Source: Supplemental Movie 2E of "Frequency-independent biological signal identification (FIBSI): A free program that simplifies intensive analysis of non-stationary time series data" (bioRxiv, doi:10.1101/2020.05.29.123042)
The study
The authors present a program that detects events in time series and test it on two kinds of data: voltage recordings from rodent sensory neurons and fluorescence films of the gut in living zebrafish larvae, unfed or fed.

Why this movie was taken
It is one of two example films of fed larvae; three others show unfed larvae. The fed larvae were wild-type AB, given live Paramecium for 2 h at 6 days post-fertilization. At 7 days they were bathed for 2-4 h in Nile Red (red), a contrast dye that outlines the intestinal tract; it is not a muscle or calcium reporter. Larvae were anaesthetised with tricaine, embedded in agarose and imaged at 22 °C on a confocal microscope (10X). Single panel, one larva. 1 frame = 0.592 s, playback 30 frames/s; about half the frames in this file may be duplicates, so total real time is unsure. Acquisition scale 1.406 µm/pixel; no scale bar or clock, and the frames may be cropped or resized.

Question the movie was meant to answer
How does the dye-outlined gut move over time in a fed larva, and does the movement differ along its length?

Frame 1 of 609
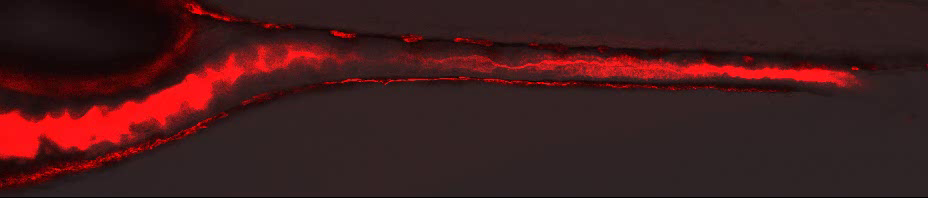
The gut of a 7-day zebrafish larva is a simple tube: a folded epithelium surrounds the lumen, wrapped by circular and longitudinal smooth muscle under enteric neurons and pacemaker-like interstitial cells. In other larval studies, contraction waves often start near the bulb–mid-intestine region, running headward to mix food in the bulb and tailward to carry it toward the vent. This film asks whether such movements differ along the gut after a Paramecium meal; tricaine, which blocks sodium channels, may weaken the neural part. Nile Red marks the contents and lipid-rich tissue, so muscle activity must be inferred from changes in lumen shape.

The anterior gut now holds a broad lumen beneath what is probably the swim bladder, and its epithelial folds indent the dye into a scalloped edge with dye filling the clefts between them. The intestine then narrows, and its next stretch holds only faint dye, so the lumen there is either nearly closed or partly out of the optical section. Farther back, a thin, wavy lumen thickens into a brighter column that ends near the vent, probably retained contents. The dark band around the dye is mostly gut wall; the outer stained line is probably ventral skin. One frame cannot tell a contracted segment from a resting narrow one.

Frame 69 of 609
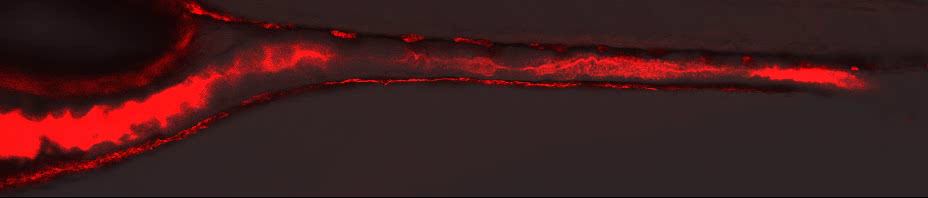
The gut wall is actively squeezing its contents, in two directions along its length. Where the bulb tapers into the intestine, circular muscle probably pinches the lumen three times: the dye bridge is thinnest near frames 13, 37 and 67 and refills between. In the second squeeze the narrowing shows in the arm of dye farther tailward at 31, in the middle cleft at 35, in the cleft nearest the bulb at 37 and faintly in the bulb at 45, so it runs headward. The dye returns to almost the same clefts, so much of the content shuttles locally, which would mix more than transport.

The same squeeze in the arm also sends a slower wave tailward. A folded lumen with side clefts fills behind the arm at 35 to 39, the head end of the long folded lumen thins by about 51, and the stretch before the vent starts to narrow at 61, leaving a shorter plug against the vent by now. In other fed larvae, smooth-muscle calcium waves also spread both up and down from one site (PMC8821699). A shift out of the optical section could exaggerate the narrowing, but its orderly tailward progress favours a contraction pushing dye on. No expulsion is visible.

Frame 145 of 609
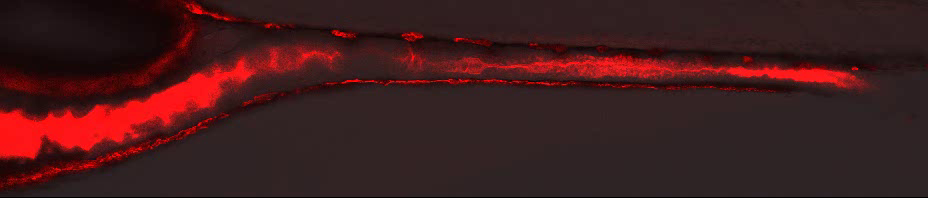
The wall where the bulb tapers keeps squeezing and relaxing, so contents still shuttle more than they advance. The cleft nearest the bulb thins at about frames 97 and 121, 24 to 30 frames apart like the earlier squeezes, which suggests a rhythm. At 101 the tail end of the bulb itself narrows just after the cleft does, so the constriction runs on into the bulb. The dye's return to the same cleft supports repeated local circular-muscle contraction.

From about 133 the arm fades and is narrowest near 137, and the middle cleft dims by 145 while a tuft of dye brightens just tailward of the arm. A contraction has probably started in the arm and is spreading both ways, as in the squeeze around frame 31.

The hind gut recovers from its earlier closure. The plug's head end retreats until about 85, then advances from about 105 until it nearly rejoins the folded lumen. The gap was therefore a contraction that relaxed; contents could have refilled it from either side. Haze reaches just past the plug's vent end at 81, 95 and 105 and then withdraws, so the vent may be opening briefly and letting a little dyed fluid out. Most contents stay inside.

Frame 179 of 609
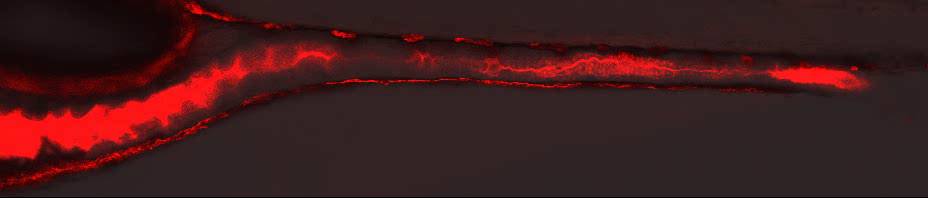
The contraction that began in the arm now travels both ways. Headward it is weak: the cleft nearest the bulb dims only slightly around frame 147 before the clefts and arm refill. A stronger squeeze follows, narrowing the arm and middle clefts at 167 to 171, the cleft nearest the bulb at 173 and the bulb slightly by 179, while the arm is already refilling. This order supports a constriction moving headward, as reported in other larvae, although motion through the optical section could exaggerate it.

Tailward the wave is slower. Dye gathers into a compact patch behind the arm at 149 to 153, the head end of the folded lumen draws to a fine line at 161 to 169, and the stretch before the vent thins at 173 and is nearly closed by 177, when the plug shortens abruptly. The hind gut is therefore closing in sequence, about 40 frames after the arm narrowed, rather than pinching at random places. Circular muscle is probably sweeping contents toward the vent, and the plug becomes shorter and slightly thicker. The vent end stays put, so most of the plug is retained. A similar tailward wave crossed the gut about 105 frames earlier.

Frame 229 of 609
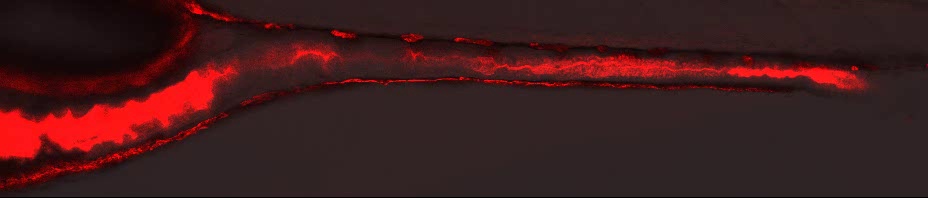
The wall behind the bulb squeezes at least twice more, and both squeezes run headward, which strengthens the earlier suggestion of a retrograde contraction wave. In the first, the middle cleft fades at frame 196; by 204 it is refilling while the next cleft headward is thin. In the second, the arm dims first, at 221, then the two clefts headward of it dim by now as the arm refills. During both, the bulb's contents end in a blunt, full front, as if pushed back into the bulb, which would mix the meal. The middle cleft empties roughly every 28 frames, suggesting a pacemaker-like rhythm.

The last stretch of the hind gut has a faster movement of its own. While the stretch before the vent is closed, the plug is squeezed into a short, thick, slanted mass, and haze pushes past its vent end at 189, 201 and 211, withdrawing between. Muscle around the rectum and vent is probably contracting every 10 or so frames against the retained plug; rapid rhythmic anal movement is known in other larvae (PMC8821699). Some dyed fluid may escape, but most stays. After about 217 the closed stretch relaxes and the plug lengthens headward until it nearly meets the folded lumen.

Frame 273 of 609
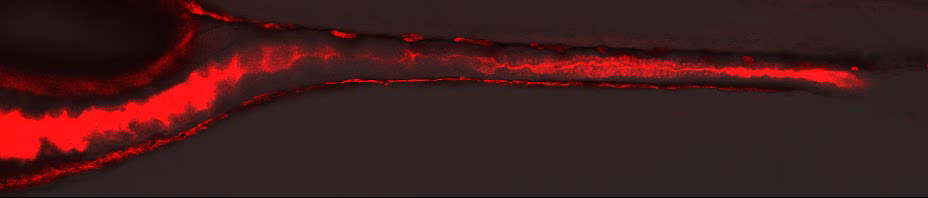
The wall behind the bulb keeps its regular, headward-running squeeze, now seen through another full cycle. The clefts refill by frame 244; at 251 the arm and middle clefts are dim while the cleft nearest the bulb is still full. By 258 that cleft has emptied and the bulb contents end bluntly, although the arm is already refilling. All are filled again by 266 to 273, and the arm is now fading, so the next squeeze has probably begun. Emptying still recurs every 26 to 29 frames, which fits a pacemaker-driven rhythm, and the refilling shows that most content pushed headward returns.

The hind gut does not follow this beat. The stretch before the vent gradually reopens, and the plug thins as it reaches headward, forming a nearly continuous column with the folded lumen. The wall there has probably relaxed, letting contents spread between the two, although a shift in the optical section could contribute. The vent end holds, with no visible expulsion.

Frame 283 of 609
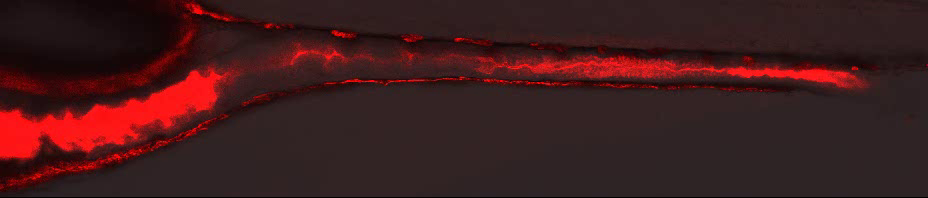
The wall behind the bulb completes the squeeze that was just starting, and closer sampling now shows the contraction passing headward cleft by cleft. The arm is dimmest around frame 275 while the middle cleft still holds dye. The middle cleft empties by 276, and the cleft nearest the bulb shrinks through 280 and is nearly gone by now. The bulb's contents end in a broad, blunt front, as if circular muscle has pushed them back against the meal. The middle cleft last emptied at about frame 251, so the beat still fits a steady pacemaker.

The arm relaxes behind the wave, regaining a fine, branched lumen from 276 onward while the stretch between it and the bulb is nearly closed. Its early refill therefore probably comes from contents left behind or lying tailward, or from the lumen returning to the optical section, rather than mainly from the bulb as I implied earlier.

The folded lumen and vent plug barely change, so this squeeze has no clear effect on the hind gut.

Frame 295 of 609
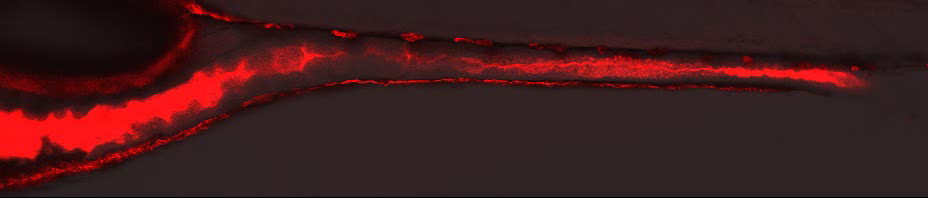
The wall behind the bulb relaxes after the headward squeeze, and its lumen reopens from both ends. The cleft nearest the bulb is still empty at frame 285, fills from 287 and is a stout, spiked extension of the bulb's contents by 291 to 295, so part of the meal pushed headward flows back as the circular muscle slackens. Meanwhile, dye spreads headward from the arm into the middle stretch while a dim gap still separates it from the bulb. Bulb contents therefore refill the first cleft, but the middle stretch probably fills from the arm. Its grainy, diffuse signal could also mean that the section only grazes the lumen there.

The arm also launches a wave tailward. At 285 to 287 its dye stretches back into the narrow lumen behind it; from 289 that tail separates and moves on, brightening the tuft farther back at 293 to 295 as the tailward half of the arm empties. Circular muscle has probably closed the back of the arm and is driving a small bolus toward the hind gut, as around frames 31 and 137. The arm's head end widens at the same time, so contents are divided between the two directions.

The folded lumen and vent plug have hardly changed so far.

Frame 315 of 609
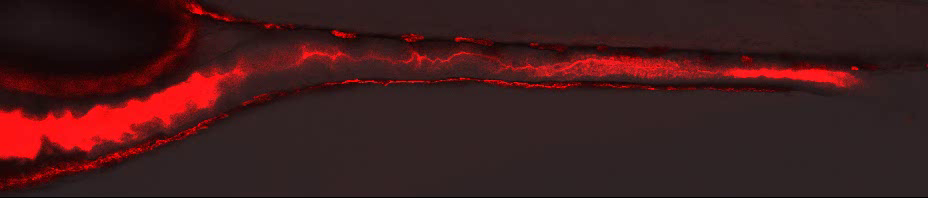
Two contractions now leave the arm in opposite directions. The headward beat sweeps contents through the wall behind the bulb. The middle stretch is full and nearly meets the bulb at frames 298 to 302; by 305 its dye lies closer to the bulb, and at 308 to 311 it is almost empty while the cleft nearest the bulb is still full. That cleft then shrinks through 312 and 315 as the middle stretch faintly refills from the arm side. The beat comes about 30 frames after the last, so the pacemaker-like rhythm holds.

The slower tailward wave that left the arm near 290 has moved on. Behind it a fine, branched lumen links the arm to the folded lumen by 303 to 308, probably because that wall has relaxed again. The head end of the folded lumen then draws to a fine line at about 311, and by 315 the stretch before the vent is thinning and the plug begins to separate. Contents are probably being pushed tailward ahead of the contraction.

Earlier waves crossed the same route after leaving the arm near 31 and 137, so this slower pattern recurs about every 105 to 150 frames. No expulsion is visible.

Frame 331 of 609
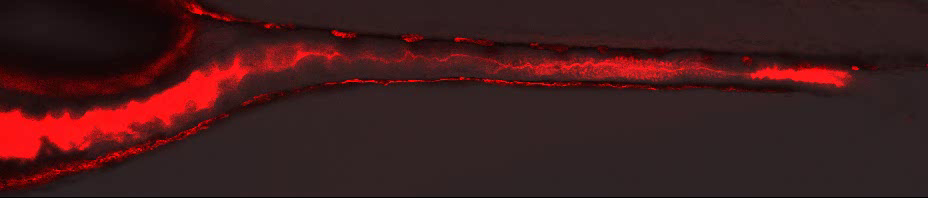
The wall behind the bulb relaxes after the headward squeeze, and the lumen refills from both sides as before. The cleft nearest the bulb stays linked by a thin bridge at frames 315 to 318, so this squeeze may not have closed the lumen completely. The narrowing nevertheless runs on into the bulb, slightly pinching its tail end at about 319 and lying farther headward by now. Behind it the cleft thickens quickly from 320 and is stout by 326, as bulb contents flow back, while grainy dye in the middle stretch, probably supplied from the arm, strengthens and meets it.

The arm's head end broadens while its branched tailward lumen thins. The next headward squeeze is probably starting there, though loss from the optical section could look similar.

The tailward wave now reaches the stretch before the vent, about 30 frames after it left the arm. That stretch closes from 321, the plug's head end retreats tailward, and only a thin thread joins it to the folded lumen. At 325 haze pushes past the vent end and is gone by now, so the push may have forced out a little dyed fluid. The vent end then blunts and draws slightly inward, probably as rectal muscle tightens; most contents stay inside.

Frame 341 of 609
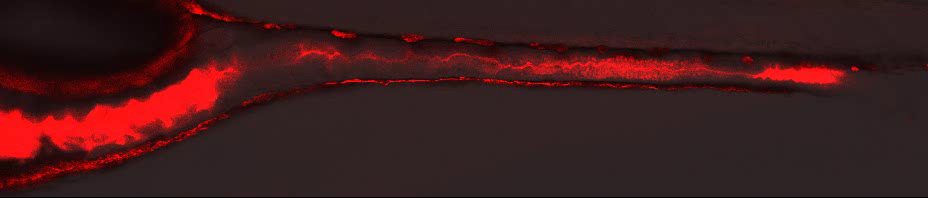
The contraction that was starting in the arm runs headward again and closes the stretch behind the bulb. At frame 333 the tailward part of the middle stretch thins first, leaving dye mostly in the cleft ahead of it. By 336 the whole stretch is nearly empty, while the cleft nearest the bulb stays full until 339 and is shrinking by now. Circular muscle is probably squeezing the contents against the meal: the bulb's tail end broadens by about a tenth over the interval, although part of that is recovery from the previous narrowing, so the amount moved is probably small. The middle stretch last emptied near frame 308, so the beat still repeats about every 28 frames.

The wall behind the wave already relaxes: the arm regains a fine, branched lumen, and from 339 diffuse dye spreads headward from it while a dim gap separates it from the bulb. This again favours refilling from the arm, or its return to the section.

The stretch before the vent stays closed, with only a thin thread reaching the plug, and the plug's vent end continues to draw slightly headward. No expulsion is visible.

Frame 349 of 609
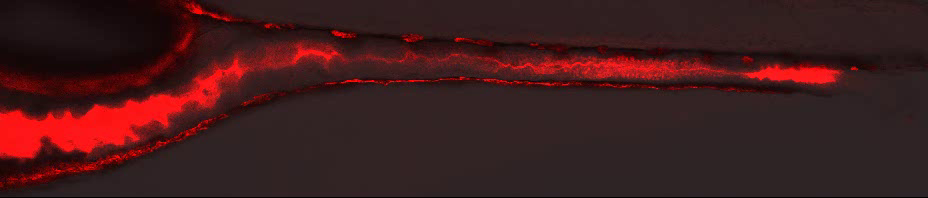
The headward contraction passes into the tail end of the bulb, as earlier beats did, but pinches it more tightly than any so far. At frame 344 the bulb contents still end in a broad, blunt front, with the cleft behind them thin and faint. By 348 that front has narrowed to an irregular neck, while the cleft has refilled and joins the diffuse dye spreading from the arm. Circular muscle at the bulb's end has probably tightened as the wall behind relaxed, squeezing some contents headward and some back past the wave. Relaxation lets the cleft refill, and active squeezing by the bulb end probably helps; such two-way flow would mix the meal.

Near the vent, the plug briefly thins and stretches tailward at 344, with a faint haze just beyond its end, then is short and thick again by 348 and the haze fades. This resembles the brief haze pulses seen earlier, so a small release of dyed fluid is possible, though movement in the optical section could mimic it. The plug now ends farther from the vent than before, and most of it stays inside.

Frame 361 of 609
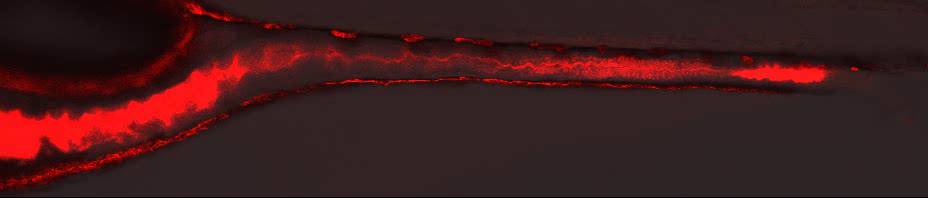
The headward contraction travels on into the bulb, supporting the idea that the bulb wall itself squeezes. From frame 351 the bulb narrows ahead of its tail end, mainly as the ventral folds press inward, while the neck behind widens into a stout, continuous lumen by now. Circular muscle is probably pushing the meal headward and letting some slip back into the relaxing neck, which would mix it; the grainy ventral edge suggests tilted folds grazing the section.

The arm stays filled through about 357, then fades by now as diffuse dye occupies the stretch ahead. The next squeeze is probably starting there, about when the 28-frame rhythm predicts.

Near the vent, the whole plug is displaced headward: its vent end draws back, stepwise rather than smoothly, while its head end advances toward the folded lumen. Muscle around the rectum is probably squeezing it back into a relaxing segment, in pulses roughly 8 frames apart. The faint streak and haze left behind at 353 to 361 lie mainly in the passage the plug has vacated, up to the vent, so they are probably a residue of dyed fluid there rather than clear release. Most of the plug is retained.

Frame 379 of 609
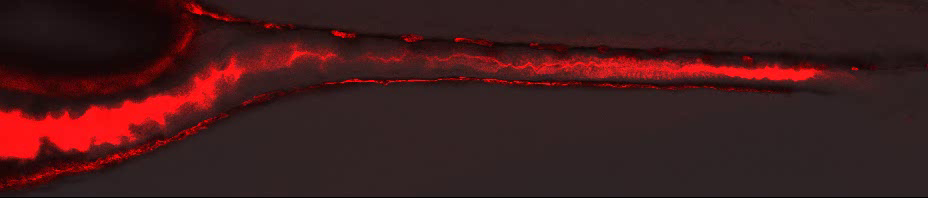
The wall behind the bulb beats again on schedule, but this headward squeeze does not close the lumen at the bulb. The arm and middle stretch fade by 364 and the middle stretch is nearly empty by 367, about 30 frames after its last emptying. The cleft nearest the bulb thins a little around 373 but stays joined to the meal. From 376 the bulb itself narrows while dye refills the middle stretch, probably from the arm. This repeats the earlier bulb narrowing about 28 frames later, supporting one wave that runs into the bulb and varies in how tightly it closes the neck.

The plug keeps moving away from the vent. Its vent end draws farther headward while its head end joins the folded lumen by about 365 to 371, forming one thick column. Because both ends shift the same way, contents are being pushed back up the hind gut, not just spreading as the wall relaxes; rectal contraction against a relaxed stretch is the likely cause. The faint streaks at 367 to 371 lie in the narrow passage between the plug and the vent and then fade, so a little dyed fluid probably enters that passage with each pulse. Release beyond the vent is not clear.

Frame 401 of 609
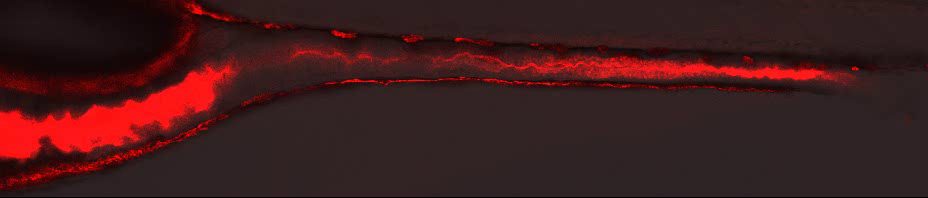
The bulb wall relaxes first, then the next headward squeeze closes the stretch behind it on schedule. The narrowed tail end of the bulb widens by 383 to 386 as its ventral folds draw back, so the meal spreads into it again. The middle stretch stays full through about 390, fades at 394 and is nearly empty by 397, about 30 frames after its last emptying. The cleft nearest the bulb keeps its spiked shape until 397 and is shrinking now against a blunt bulb front. The neck closes further than in the last cycle, so the rhythm is steadier than the strength of closure. The arm already carries a fine lumen behind the wave.

Near the vent, a faint haze lies just beyond the plug at 379, appears as a separate patch farther out at 383, then fades. This outward spread makes a small release of dyed fluid more likely. The plug's end tapers tailward again from 394, probably as the vent region reopens, but most contents remain inside.

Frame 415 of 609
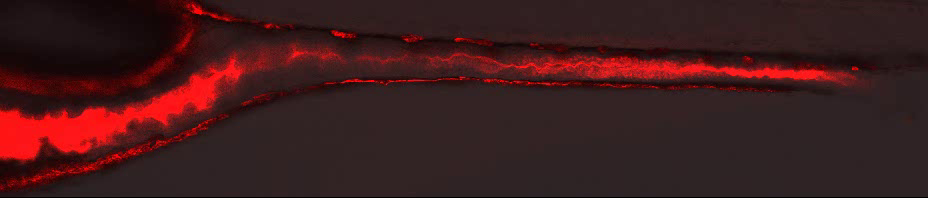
The headward contraction runs out of the intestine and into the bulb, where the wall itself now narrows in sequence. The tail end of the bulb is still broad at frame 403, becomes ragged and thinner at 406, and is pinched to a narrow neck by 408. By 413 to 415 that end has widened again while the narrowing lies farther headward, with the ventral folds pressing into the meal. This moving constriction suggests a travelling wave of circular muscle rather than simple swaying of the gut. It comes about 30 frames after the last bulb narrowing, so the bulb shares the intestinal beat. The meal is probably pushed headward while some slips back through the relaxing neck, which would mix it.

Behind the wave, the arm brightens from 403 and diffuse dye bridges it to the bulb from 408, as in earlier refills.

The hind gut barely changes: the folded lumen and plug remain one column, and the tapered vent end persists without clear further release.

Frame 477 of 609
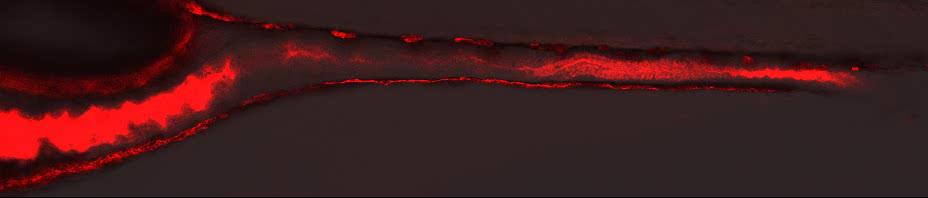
The wall behind the bulb keeps its beat, but the squeeze weakens. The bulb's tail end is pinched to a thin neck at frame 436, 28 frames after the last pinch, and is broad again by 446. The next squeeze comes on time: the arm dims at 453, the cleft nearest the bulb at 459, and the bulb narrows only slightly at about 469. Its headward order is unchanged, so the pacemaker-like drive probably continues while the force, or the amount of dye being moved, falls. The middle stretch stays dim, without its usual strong refill, so narrowing there is harder to judge.

The arm launches another tailward wave. At 443 to 449 its dye lengthens tailward as a scalloped lumen and breaks away as a small bolus; by 455 to 461 the lumen farther back is fuller, and by 467 the lumen behind the arm has almost vanished. The head end of the folded lumen then retreats tailward and its middle becomes fuller at 473 to 477, as if circular muscle is gathering contents ahead of the wave. The stretch before the vent is only starting to thin. Waves have now left the arm near 31, 137, 290 and 443, about 105 to 155 frames apart. No clear expulsion is visible.

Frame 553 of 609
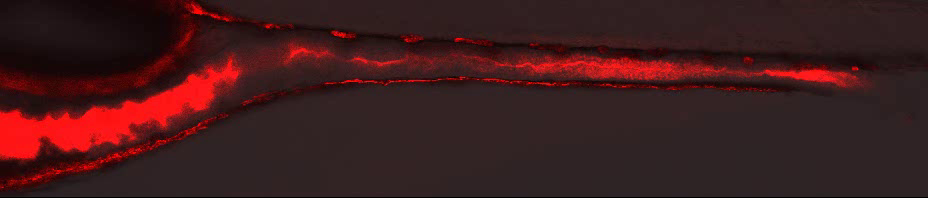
The beat behind the bulb is weak but has not stopped. Small narrowings pass headward on schedule: through the arm at 481 and the cleft nearest the bulb at 487, again at 515 to 517, and again at 543 to 547. The bulb responds slightly near 495 and 525 and the bulb's tail end and spiked cleft otherwise look full. Timing stays at 28 to 30 frames while the squeeze shrinks, so muscle force has probably dropped more than the pacemaker drive; the already dim middle stretch makes strength there uncertain.

The tailward wave that left the arm near 443 now closes the end of the hind gut. The stretch before the vent pinches at 490, and the plug's head end retreats until, at 515, a short, thick plug sits against the vent. Circular muscle is probably pushing contents tailward. Haze reaches slightly past the vent at 495 and 515, perhaps a small leak, but most is retained. From 523 the wall relaxes and the plug tapers headward again. This stretch last pinched near 321, about 170 frames earlier, so the slow pattern is irregular.

From 543 dye again leaves the arm tailward, and by now a thin, wavy lumen extends behind it: another tailward wave has probably begun.

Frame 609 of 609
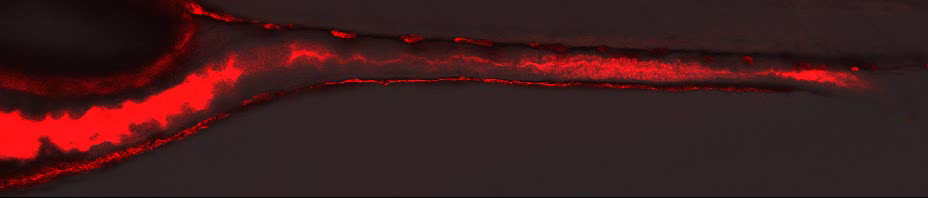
The fast beat behind the bulb now stops: after the weak squeeze at 543 to 547 no further narrowing passes, although two more were due by the end, near 575 and 603. The bulb and its spiked cleft remain full and almost still. From about frame 572, diffuse dye spreads across the middle stretch and joins arm to bulb without the usual emptying, so that wall has probably relaxed and is letting contents seep in.

The tailward wave continues without that beat. The wavy lumen behind the arm is clearest at 562 and reaches farther back by 571, then thins as the wall closes behind the moving dye. The folded lumen's head end becomes blunter and fuller around 575 to 590, and the stretch before the vent narrows from about 593, where the plug had tapered headward until about 581. The plug is shorter and thicker by 609, so the wave has reached the hind gut about 50 frames after it left the arm. Faint haze past the vent end may be a small leak; most contents stay inside.

Overall, this fed gut moved differently along its length: a 28-frame headward squeeze near the bulb that faded late, slower tailward waves from the arm to the hind gut, and quick pulses at the vent.

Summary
The larval gut squeezes its contents by wall contraction, inferred here from the shape of the Nile Red-stained lumen. Circular smooth muscle is the likely driver, but neither muscle nor pacemaker activity was recorded. Three patterns appear. First, from the start until about frame 547, the wall behind the bulb narrowed 20 times, 24 to 30 frames apart and about 28 on average (roughly 17 s if every frame is unique, about half that if half are duplicates). Each constriction ran headward from the arm or the clefts next to it and in most cycles on into the bulb, most strongly at 349 to 437; the beat weakened after about 440 and was absent after 549. Refilling followed, so most contents shuttled back and mixed. Second, five slower waves left the arm tailward near 31, 137, 290, 443 and 543, and closed the stretch before the vent 30 to 50 frames later. Third, the plug and vent pulsed about every 8 to 14 frames for a time, and at 345 to 390 the plug was pushed headward. Faint haze suggested brief leakage, but most contents stayed inside.

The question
Largely answered for this larva: the gut moved differently along its length. Behind the bulb, a fast constriction travelled headward (frames 275 to 293, 307 to 319, 335 to 351, 395 to 409). From the arm backward, slower waves travelled tailward (137 to 177, 290 to 323, 443 to 490), 100 to 155 frames apart. Both left the same region, which fits ascending and descending muscle calcium waves in other fed larvae (PMC8821699). Tailward waves continued as the headward beat faded. Exact rates remain uncertain because of possible duplicates, and movement through the optical section could mimic narrowing. One larva cannot show what feeding changes.

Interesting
1. The arm sent frequent waves headward and rarer ones tailward. One region may hold the trigger for both, with the tailward waves perhaps needing stretch or enteric neurons. The directions are well supported; the trigger is a guess. Imaging smooth-muscle calcium while locally silencing enteric neurons, at several tricaine doses, would test this.

2. Timing stayed steadier than strength: the beat kept about 28 frames while closure varied (weak near 373, tight at 403) and then faded from 440. A pacemaker may set timing while enteric neurons or filling tune force. The variation is well supported, the mechanism a guess, and the final silence covers only about two missed beats. Blocking Ano1 or Kit in interstitial cells should disturb timing; tetrodotoxin or enteric neuron loss should alter mainly force. Volumetric imaging would exclude section drift.

3. Haze at the vent came and went (81 to 105, 189 to 211, 325, 383 to 387, 495 to 515), often as a tailward wave reached the plug, while the plug stayed. The vent may release fluid while retaining bulk. I am confident of the pulses but not of release; fluorescent beads of different sizes in the gut, with fast volumetric imaging at the vent, would show whether anything leaves.

